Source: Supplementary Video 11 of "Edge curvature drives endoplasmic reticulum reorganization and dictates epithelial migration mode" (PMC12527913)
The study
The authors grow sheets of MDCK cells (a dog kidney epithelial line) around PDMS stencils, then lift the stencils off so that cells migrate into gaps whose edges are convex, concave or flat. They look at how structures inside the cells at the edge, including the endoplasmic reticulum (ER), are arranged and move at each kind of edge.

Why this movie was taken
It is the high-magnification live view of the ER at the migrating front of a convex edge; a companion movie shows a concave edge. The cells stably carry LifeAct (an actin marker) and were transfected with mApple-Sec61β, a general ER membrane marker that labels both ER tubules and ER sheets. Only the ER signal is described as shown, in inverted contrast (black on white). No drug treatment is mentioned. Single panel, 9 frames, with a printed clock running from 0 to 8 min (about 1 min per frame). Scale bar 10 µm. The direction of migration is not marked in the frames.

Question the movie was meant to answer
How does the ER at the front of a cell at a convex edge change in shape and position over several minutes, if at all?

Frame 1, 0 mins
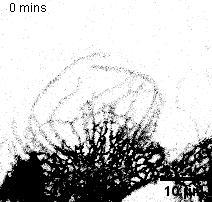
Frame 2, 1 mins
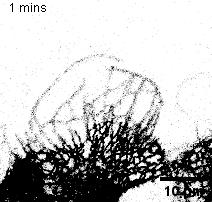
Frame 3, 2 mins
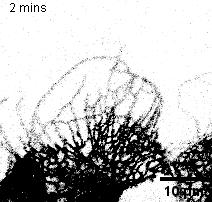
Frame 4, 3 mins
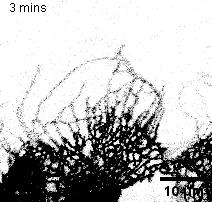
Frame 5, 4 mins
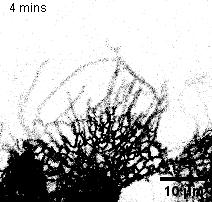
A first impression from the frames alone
ER arches seem to be built from the flanks, along the front, and then repeated as a second tier farther out. Seen: at 0-2 min an arc from the sparse flank lengthens over the apex and meets the arc from the denser flank. At 8 min a strand rising from the denser flank's corner has turned sharply and runs across the front toward the apex, outside the old rim, with a shape like the first arch. Inference: the ER may pioneer the front with transverse tubules, one tier after another, rather than only by radial extension. This would make the tubular front modular. Curved microtubules along the margin could guide it.

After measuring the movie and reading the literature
ER tubules form arches along cell front
In two cells crawling out from a bulging edge, thin ER tubules run along the cell front as arches and later ones appear farther out, but the outer arch in this movie is a forward-growing tubule that bent over and never closed, and what guides it was not imaged.

What is missing comes first. No movie shows ER and microtubules together in an arch, none samples faster than a minute at an arch-bearing front, and no arch was followed under a drug. Cause is untested, and the cells are few: arches are clear in 2 of 2 scorable convex cells, this one and Video 6; Video 9 is too coarse in time.

The first reader saw arches built from both flanks and repeated as an outer tier. The arches are real, but the construction differs. In the first rim one arc of two extends: the sparse-flank tip advances about 3.3 µm in 2 min while the dense-flank tip withdraws about 3.8 µm. They become joined as a strand rises at the withdrawing tip. Both were present in the first frame, so their origin is unknown.

The old rim then moves back 2.1-3.8 µm in 8 min. Outside it, a strand climbs radially from the dense corner until 6 min, stalls, and at 8 min has bent and runs 6-7 µm across the front. Its transverse path measures 85 against 13 a frame earlier and at most 18.5 off-path. A gap remains before the apex. The outer tier here is one unclosed strand in one frame, and it began radially.

Video 6 gives mixed support. Arc A fills progressively from the left flank between 2 and 6 min. Loop B, outside it, appears within one interval with no resolved direction. Arc C left fills from both ends, middle last, and arc C right is weak and fades. So later arcs outside earlier ones occur in both cells, but flank-first growth holds for only one of four traced paths there. The arcs lie inside the LifeAct edge by eye. One concave cell shows no such tiers.

The best explanation, about 60%, is ordinary tubule extension in which some tubules bend near the margin and older arcs drift rearward into the mesh. Microtubule guidance fits curled microtubules in one fixed panel and the paper's sliding and tip-attachment perturbations, but is inference. Replacement of radial growth by a modular transverse programme is not supported.

The source prints this movie as Fig. 2i and reports forward growth and retraction, without transverse arches or tiers in the passages read. It is also the nearest paper I opened; PMC11236710 and PMC8355327 are more distant. What is left as new is the geometry and order of arcs in two cells. Older newt-cell work, recalled but not found, may already show it.

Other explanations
1) Focus change or dragging of an existing strand (about 15% for the frame 9 strand). For: the transverse part appears whole within one interval, as does loop B in Video 6. Against: the stem is tracked growing, drift is tiny, arc A fills progressively.

2) Radial tubules bent passively by retrograde flow (about 25%, overlaps with the best account). For: old rim moves 2-4 µm rearward. Against: the frame 9 strand lies farther forward than its earlier tip.

3) ER following the membrane margin (about 20%, overlapping). For: arches resemble the dashed edge in Fig. 2i. Against: in Video 6, 1 cell, they lie inside the LifeAct edge by eye. No edge marker is shown in the main movie.

4) Display artefact (under 5%). Contrast is clipped and signal rises over time, so faint earlier strands could be hidden; moving tips argue against it.

5) A modular programme in which transverse tiers pioneer the front instead of radial growth (about 10%). Against: radial-first growth and non-closure here, mixed filling directions in Video 6.

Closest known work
Nearest: PMC12527913 (source; opened in passages). Same cell; reports forward growth of new tubules, retraction of old ones, and dependence of tubules on sliding and tip attachment. Left as new: the transverse geometry and the later arc outside the earlier one.

PMC11236710 (opened in passages): tubular ER at the front and sheets at the back of migrating cells; no arches in the passages read.

PMC8355327 (opened in passages): dynamics of established tubules, with motor and TAC rearrangement as background; not a migrating front.

PMC7090928 (search opening only, not opened): growing microtubule tips with EB/STIM1 can extend tubules.

Recalled lead, not found by search and not opened: older newt epithelial work on ER, microtubules and retrograde flow. It could well contain this pattern, so novelty is uncertain.

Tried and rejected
Two arcs growing toward each other: rejected, the right tip withdraws. Second tier closing: rejected, gap remains. Drift as the cause: rejected. Noise as the source of the frame 9 strand: rejected by offset paths. Consistent flank-first filling in Video 6: not upheld, only 1 of the 4 traced paths fills from the flank. Video 9 for tiers: too slow. Video 13 for guidance: no ER label. Events were picked by eye, not counted blind, and Video 6 was zoomed only for about 0-30 of 60 min.

